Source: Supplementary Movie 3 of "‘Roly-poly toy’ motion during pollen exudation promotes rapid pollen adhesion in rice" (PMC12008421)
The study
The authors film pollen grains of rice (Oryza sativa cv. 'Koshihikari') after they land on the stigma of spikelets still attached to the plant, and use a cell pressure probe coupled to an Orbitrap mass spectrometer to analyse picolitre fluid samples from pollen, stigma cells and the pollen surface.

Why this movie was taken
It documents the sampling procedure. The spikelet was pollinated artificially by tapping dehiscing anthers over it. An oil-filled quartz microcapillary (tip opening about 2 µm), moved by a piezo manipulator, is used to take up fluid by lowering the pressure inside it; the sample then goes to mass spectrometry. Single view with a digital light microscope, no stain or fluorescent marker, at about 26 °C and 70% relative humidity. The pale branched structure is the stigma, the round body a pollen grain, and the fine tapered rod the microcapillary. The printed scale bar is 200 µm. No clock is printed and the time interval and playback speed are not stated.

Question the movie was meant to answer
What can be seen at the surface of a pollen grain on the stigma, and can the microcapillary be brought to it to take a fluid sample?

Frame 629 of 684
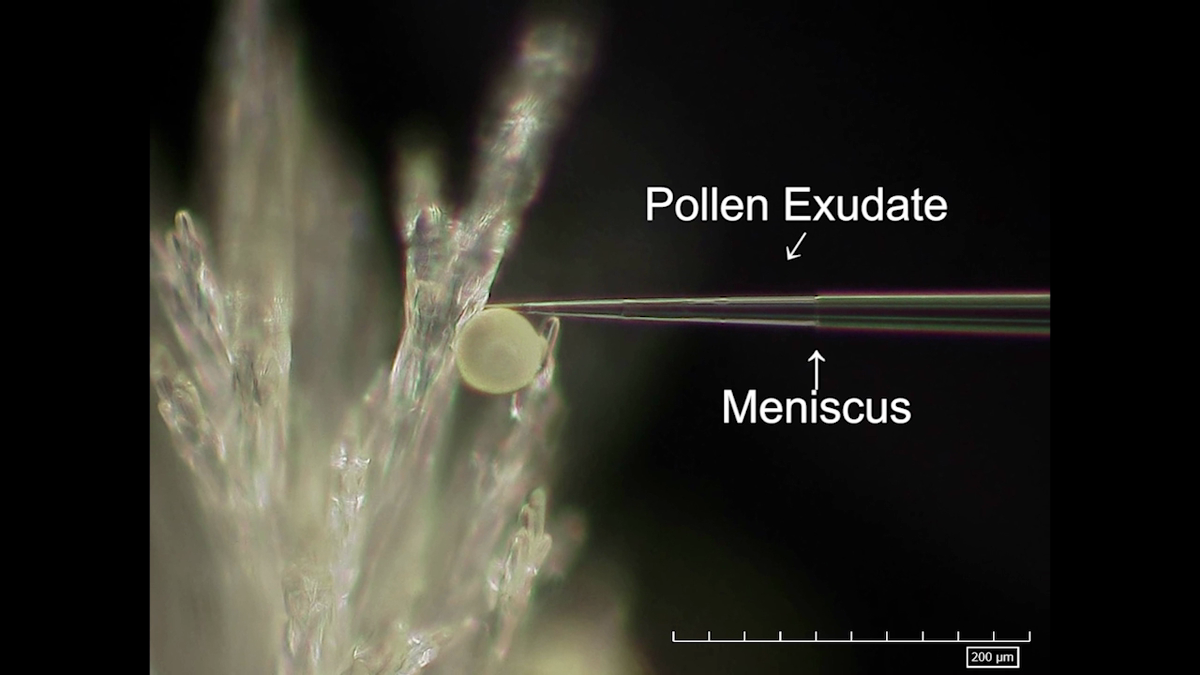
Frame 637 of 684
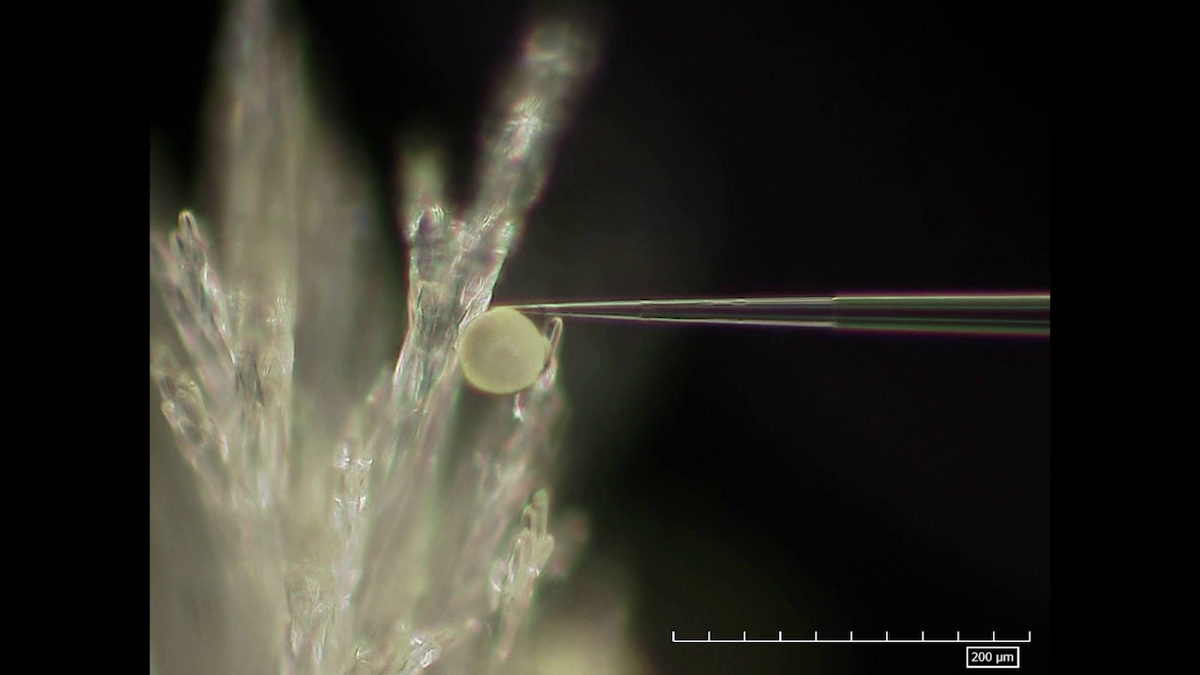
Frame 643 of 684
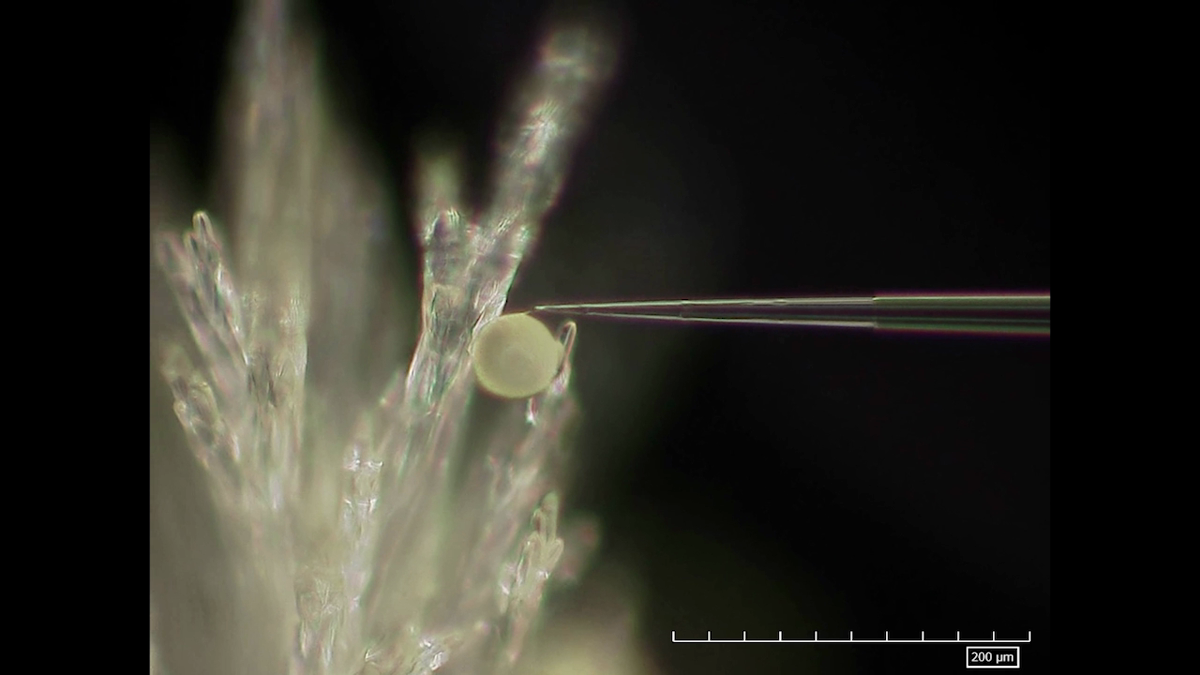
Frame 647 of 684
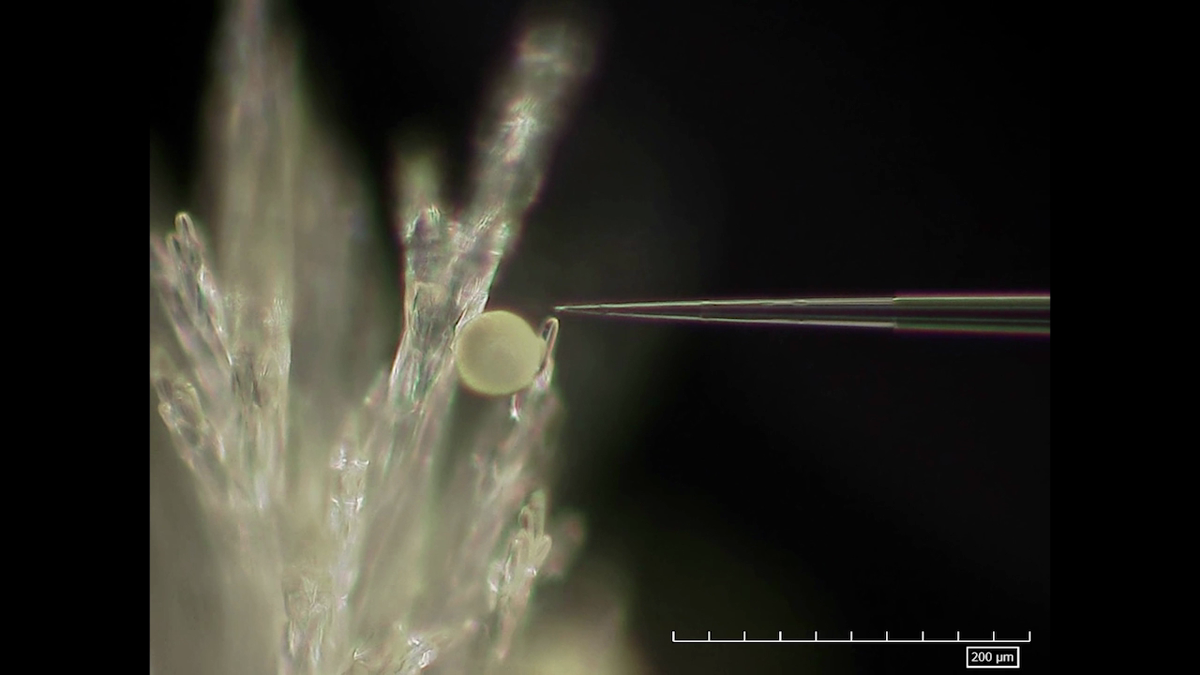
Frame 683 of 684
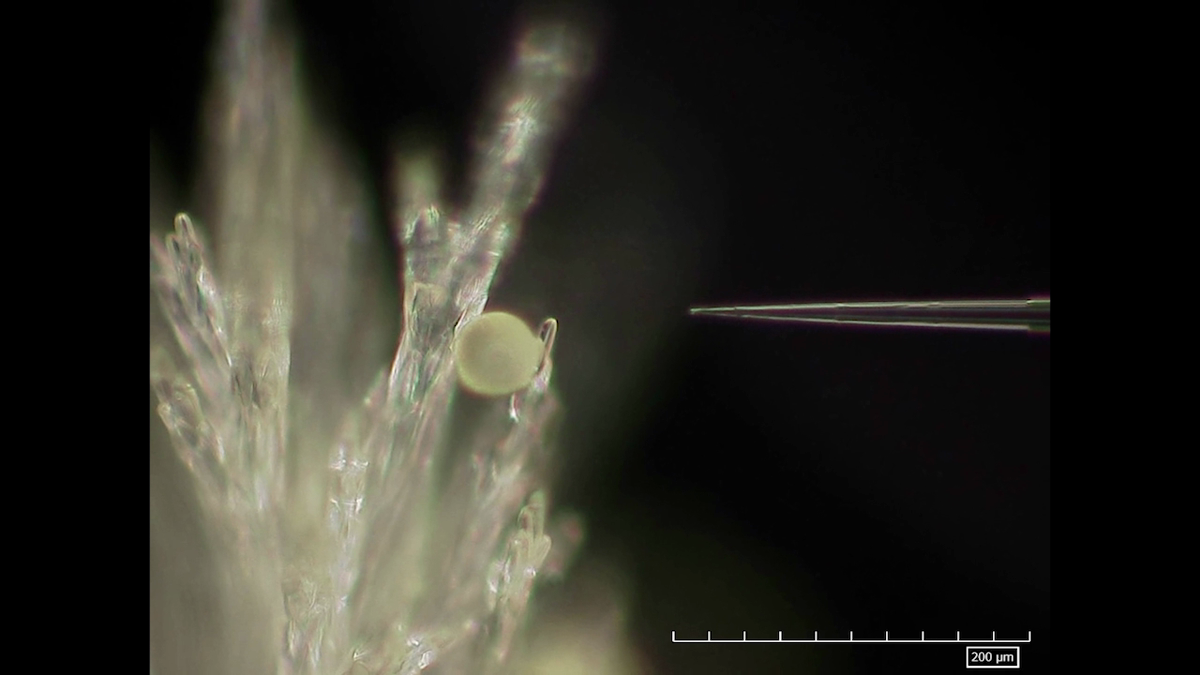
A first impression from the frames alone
The grain survives a real tug after losing most of its liquid foot, so a second, non-draining attachment probably exists. Seen: after most of the foot is gone, grain and branches are drawn about 8 µm toward the withdrawing capillary and spring back, while the stigma base moves less. The grain keeps its place on the branch. It also moved only about 1 µm relative to the branch while the foot drained. Inference: visible bulk fluid is not the only adhesive. Residual coat, direct wall-to-cuticle contact, a thin hidden film or support by the neighbouring papilla may carry the load. This suggests separate roles, with mobile fluid for wetting and a solid or thin-film bond for holding.

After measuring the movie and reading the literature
Drained pollen grain stays stuck during a tug
In the single tug filmed, a thin liquid thread dragged a rice pollen grain and its stigma about 8 µm after most of the visible liquid had been sucked away, and the grain did not come off; what held it was not tested, and the little liquid left could be enough.

What cannot be tested comes first. The movie has one grain, one tug after draining and one unique stretched image. There is no tug before draining, no force reading and no view of the hidden contact; the paper's other two movies have no capillary. So the cause of the hold is untested.

The grain rests between a stigma branch and a papilla. A capillary drains the visible wedge of exuded liquid and withdraws. In this 1 of 1 tug, the grain moves 7.7 µm toward the capillary, the fork 7.9, the branch tip 9.2 and the stigma base 5.2-5.8; all return by frame 647. The branch also rotates by 0.012 rad. A grain carried rigidly would move (7.51, 2.42) µm; it moves (7.71, 2.40). The excess, 0.19 µm or about 0.3 after the method's measured under-reading, points toward the capillary. A slight give is possible; detachment did not occur. So the first reader's observation stands.

The inference of a second, non-draining attachment is not supported. Fillets remain at both contacts to the end. At the peak the capillary has left the grain and pulls by a thread 2-3 µm wide. With assumed surface tensions this thread transmits at most about a micronewton, against several for an ideal leftover meniscus. An ideal capillary contact also loses little strength as its volume falls (established knowledge). The tug was probably too weak to probe the bond.

Several measurements limit this reading. Pollen in micrometre films of another fluid gave only 0.14-0.21 µN at slow retraction, so real capillary holds may be far below my estimate. The papilla departs from rigid rotation by 0.24-0.36 µm, so it may share the load. My earlier statement that the grain settles toward the branch during draining is withdrawn: part of that signal was a tracker jump. I lower the probability that leftover liquid alone suffices to 0.65.

The source paper already attributes fixing of the grain to surface tension of the liquid. Fig 3C, the figure that shows this sampling, is a still of a grain with a filled capillary and shows no tug. Wall-dependent hold within seconds is known in Arabidopsis, so a solid bond is plausible but not shown here. What is left as new is a single anecdote.

A useful test would pull with a calibrated needle fixed to the grain, before and after draining, on grains touching one branch only. A hidden bond predicts a detachment force above the capillary limit.

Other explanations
(1) Cradling by the papilla: the grain touches it on the pulling side. Papilla and grain moved together in x to within 0.03 µm (637 to 643) or 0.17 µm (647 to 643), but the papilla deviates in y by 0.24-0.36 µm from branch rotation, which fits some load or flex at the papilla. About 0.45 as a contributor, 0.15 as sole support. (2) A second, non-draining bond (first reader): permitted, not required; 0.12 as main carrier, 0.35 as present at all. (3) The thread pulled the branch rather than the grain: at 643 it leaves the grain's top and no liquid ridge to the branch shows in the aligned difference; the residual +0.19 µm of the grain toward the capillary also fits a pull on the grain. About 0.1. (4) Camera or stage jump: excluded in x by the tip-to-base gradient and rotation; not excluded for part of the y motion.

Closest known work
Nearest: PMC12008421 (opened), the source, which proposes liquid surface tension as the adhesive; left as new is only one unplanned drain-then-tug event in which the grain stayed. PMC9180352 (passages opened): Arabidopsis stigmas washed 10 s after pollination keep 71.3% of wild-type and 16.9% of exine-defective grains; wall-dependent hold, but washing and not draining, dry-stigma dicot. PMC6435648 (passages opened): capillary and viscous adhesion of sunflower pollen in bee-collected fluid films about 1 µm thick, 139-207 nN at slow retraction. These forces are below my 2-14 µN ideal estimate and so count against its size. PMC8001796 (passages opened): capillary force on a sphere largest at zero separation. PMC10288610 (passages opened): sphere-plane model; no volume result was read. PMC9501020 and PMC12041541 (passages opened): detachment from glass, including ryegrass; the latter says stigma measurements remain to be made. In the searches made no paper drains a foot and then pulls.

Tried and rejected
Camera drift as cause of the x motion (rejected). Thread anchored on the branch (not supported). Opening of the contact: none beyond about 0.3 µm once branch rotation is removed. Settling of the grain toward the branch as liquid leaves: withdrawn, direction depends on the reference patch. Far-left tracker discarded as black border. Same event in the other two movies: no capillary. Pull before draining: does not exist in the movie.

